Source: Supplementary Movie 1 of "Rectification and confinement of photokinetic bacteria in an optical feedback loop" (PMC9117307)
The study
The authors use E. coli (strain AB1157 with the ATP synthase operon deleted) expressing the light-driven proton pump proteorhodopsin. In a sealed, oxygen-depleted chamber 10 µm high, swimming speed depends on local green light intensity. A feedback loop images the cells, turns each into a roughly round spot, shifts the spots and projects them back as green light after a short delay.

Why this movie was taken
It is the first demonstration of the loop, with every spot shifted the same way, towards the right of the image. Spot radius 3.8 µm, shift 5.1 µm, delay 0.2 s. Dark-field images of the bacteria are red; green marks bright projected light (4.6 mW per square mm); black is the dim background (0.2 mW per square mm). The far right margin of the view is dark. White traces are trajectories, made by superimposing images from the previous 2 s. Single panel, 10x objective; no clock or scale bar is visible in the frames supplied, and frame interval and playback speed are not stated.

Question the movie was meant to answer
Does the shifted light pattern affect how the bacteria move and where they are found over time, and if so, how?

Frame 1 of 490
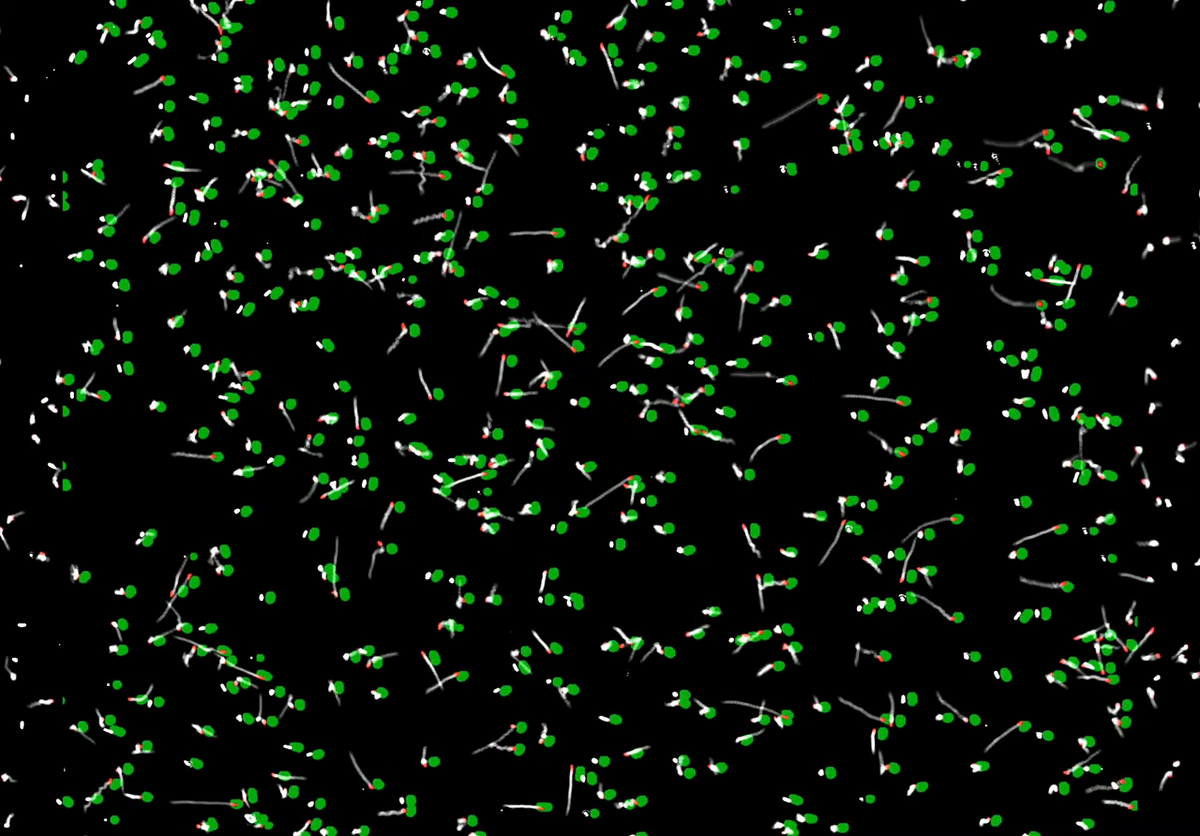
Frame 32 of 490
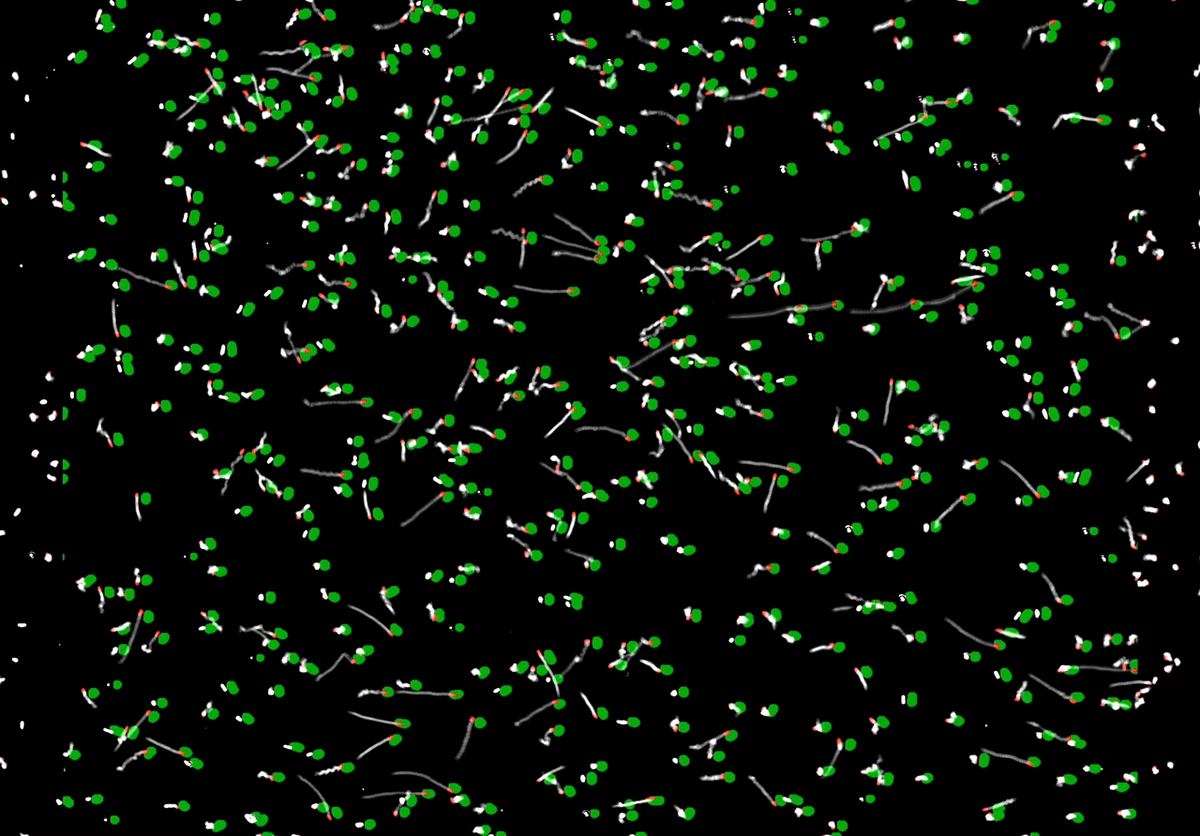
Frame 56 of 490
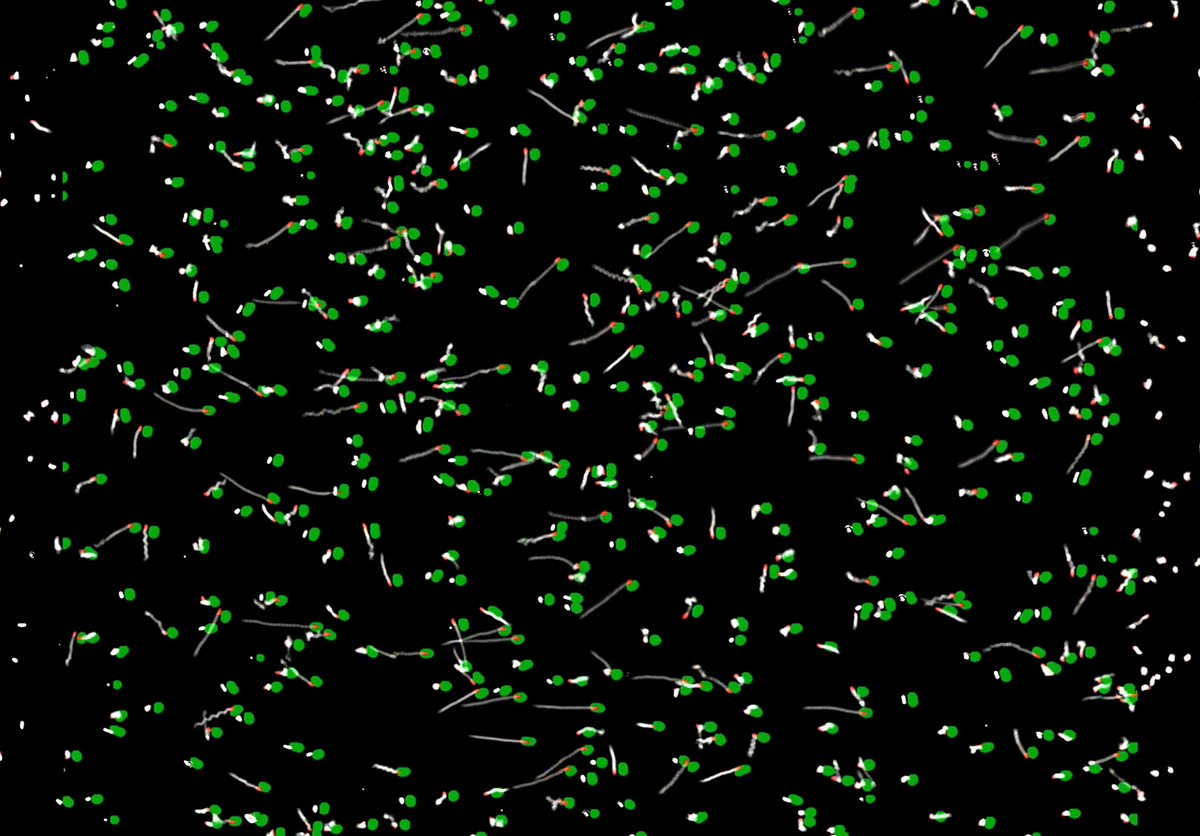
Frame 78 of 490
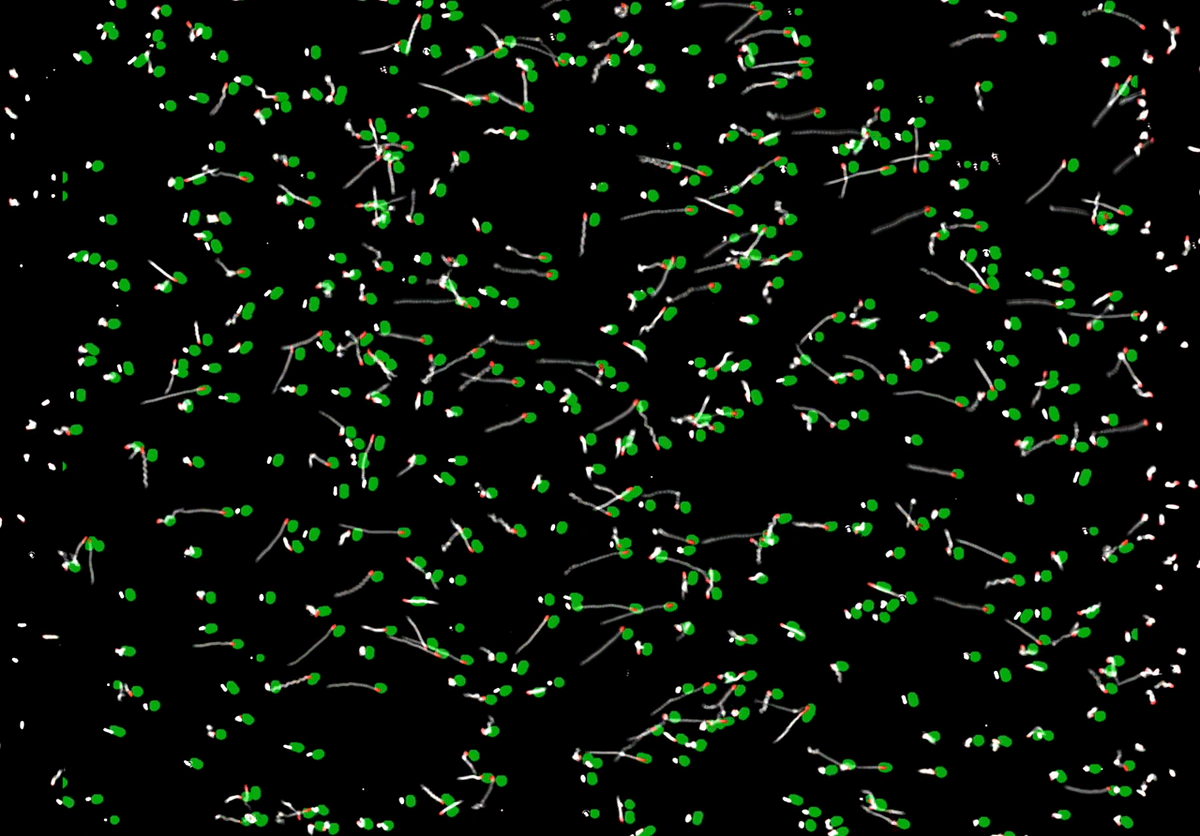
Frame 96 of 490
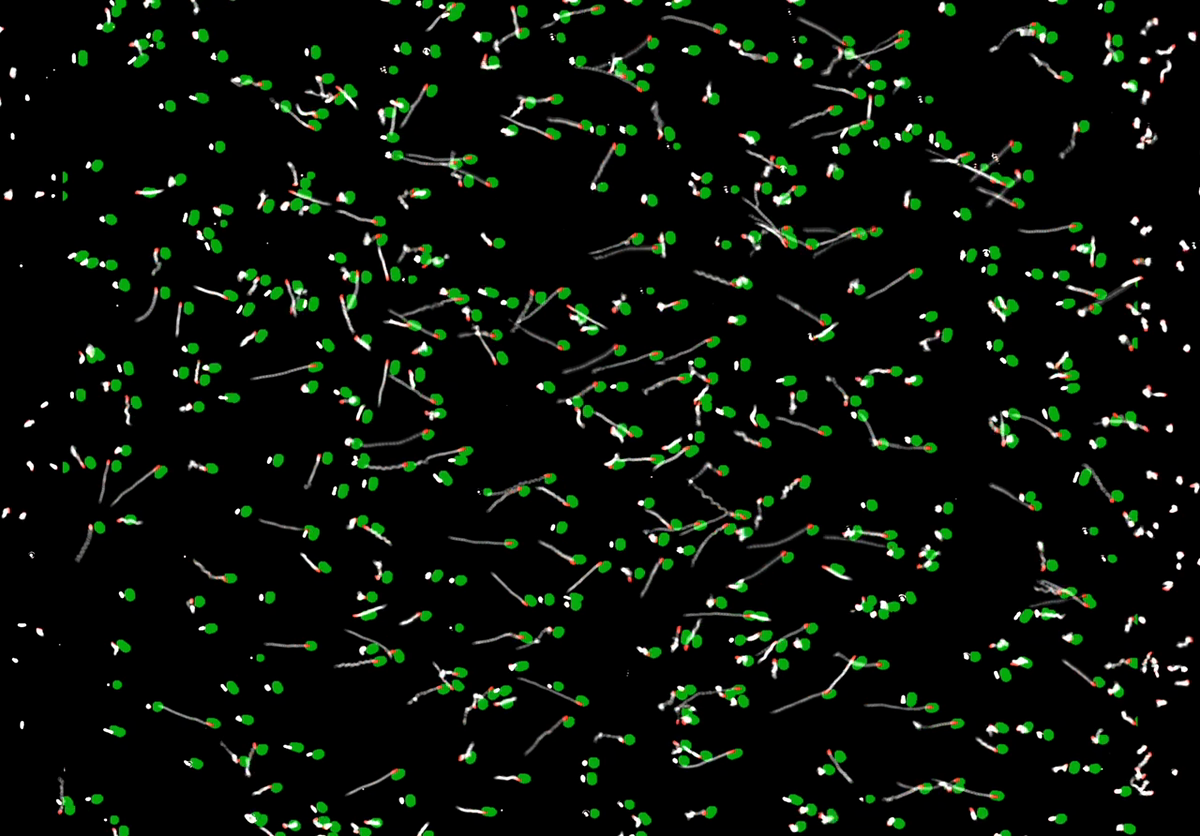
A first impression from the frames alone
The loop may have an ignition threshold, so cells below a critical speed never catch their own light. From the stated settings, a spot of radius 3.8 µm displaced 5.1 µm leaves a 1.3 µm gap. Crossing it within the 0.2 s delay needs about 6.5 µm/s, ignoring body length and edge blur. My notes put unlit headings at 5 to 6 µm/s, close to this value. Because a faster cell sits deeper in its spot, speed reinforces light. Frames show entrants from the left strip roughly doubling their traces after reaching their spots (notes at frames 179 and 230), beside slow cells that remain just short of theirs. Inference: slow and self-lit states could coexist for the same heading, making the loop a switch as well as a graded bias.

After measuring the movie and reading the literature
No sharp speed threshold found in light loop
Bacteria heading right in this light-feedback loop speed up, and 19 of 30 tracked cells slower than the proposed limit did so too, so a sharp critical speed is not supported, although a softer one cannot be ruled out.

What cannot be tested comes first. A real hysteresis test needs delay or shift swept up and down, which this movie lacks. The suggested plot of speed against distance to the spot is circular: at fixed delay, distance is the shift minus speed times delay. Movies 2 and 3 show no light overlay.

The idea is that a cell must reach 6.5 µm/s to cross the gap to its spot within the delay, and slower cells never catch their light. Part of the description holds. Unlit cells run at a median 5.4 µm/s. All five entrants I could track sped up, but only one doubled, and two started from 5.2 µm/s. Rightward runs average 10.5 µm/s, leftward 6.2. Twenty-one tracks have steady slow rightward stretches.

A sharp threshold does not follow. Of tracks moving left at 3-6.5 µm/s, 19 of 30 gained at least 1.3-fold heading right, against 13 of 37 up/down controls (p=0.028). This is modest evidence: with isolated spots it falls to 13 of 19 against 10 of 26 (p=0.07), and with stricter isolation 7 of 12 against 6 of 15 (p=0.45). Above the limit, 5 of 13 gained, which does not show the expected step. Rightward speeds of 927 tracks have no significant second mode, and the same test rejected a single mode in all six draws from a simulated sharp threshold.

Abrupt rises are commoner rightward, 10 of 36 tracks against 6 of 64 perpendicular and 3 of 35 leftward, but at run onset or unsteady moments. In steady mid-run they occur in 1 of 38. Recovery after a tumble, into brighter light, explains this equally well. A looser definition gave 5 of 28 rises at 4-6.5 µm/s, so a soft threshold stays open.

The cause is inferred. In simulation, sharp spots and point cells give the reader's switch; a 2.5 µm body and blurred edges give a graded gain and one broad distribution. Body and blur are assumed values. The 11 of 30 cells that did not gain exceed this model's prediction, and slow or surface-impeded cells may account for them.

The paper already states the outside and inside limits (Fig. 2), shows this experiment as a still (Fig. 1b), smooth delay dependence (Supplementary Fig. 1), and blames cell size and speed spread for broadening. It discusses no two-state behaviour that I found.

Verdict: rightward speeding is real and reported; the sharp 6.5 µm/s ignition is not supported in this one movie.

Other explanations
1. Sharp threshold at 6.5 µm/s (about 5%). For: stated geometry; slow rightward tracks (21); shallow dip near 5-6 and 8 µm/s in isolated runs. Against: 19/30 gain, unimodality with demonstrated power, 5/13 only above the limit, 2 entrants speeding up from 5.2.
2. Softened or lower threshold, possibly two states set at run onset (about 15%). For: onset rises 10/36 right against 6/64 and 3/35; steady 4-6.5 tracks 5/28 up against 1/51 and 0/42 (looser isolation); 11/30 non-gainers. Against: 1/38 steady mid-run rises under the stricter definition. The onset rises equally fit recovery from a tumble into brighter light.
3. Intrinsically slow or surface-impeded cells account for the slow rightward group (likely alongside the best explanation). For: some are as slow in perpendicular headings, e.g. 5.6/5.7 and 5.2/5.6, and left and perpendicular runs also have a slow shoulder. Their v1 is unmeasured; several slow tracks have no other heading to compare.
4. Measurement bias (about 10% that it explains the paired gain): spot swaps, neighbours' light and regression to the mean; control gain is 1.97 at base 1-3, so that bin was discarded.

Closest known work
Nearest: PMC9117307 (source, opened): same loop and outside/inside limits, heterogeneity and cell-size broadening. Left over here: paired per-cell gain and the test for two states, which came out negative. PMC6092124 (opened): photokinetic E. coli, 2 µm projector resolution, fast plus 35 s response; no self-following spot. PMC5823856 (opened): ATP synthase-deleted light-powered E. coli, response within about 1 s, speed saturates with intensity; no such loop. PMC9813373 (search abstract only): delayed self-propulsion to a fixed target with spontaneous chiral motion. Searches gave no direct match, limited to words in open titles and abstracts.

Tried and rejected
Distance-to-spot plot: circular. First linker disfavoured fast starts; relinked. Unfiltered pairing mixed in wiggling cells. Pair-level analysis (base 3-5 gain 1.57 against 1.04; base 5-6.5 gain 0.87 and 6.5-8 gain 1.15, both wide) was replaced by one value per track. Turn-aligned ignition: only 11 left-to-right turns. Looser count of abrupt rises (13/62 against 8/117 and 6/93) was split into onset and mid-run. Movies 2-3 unusable.

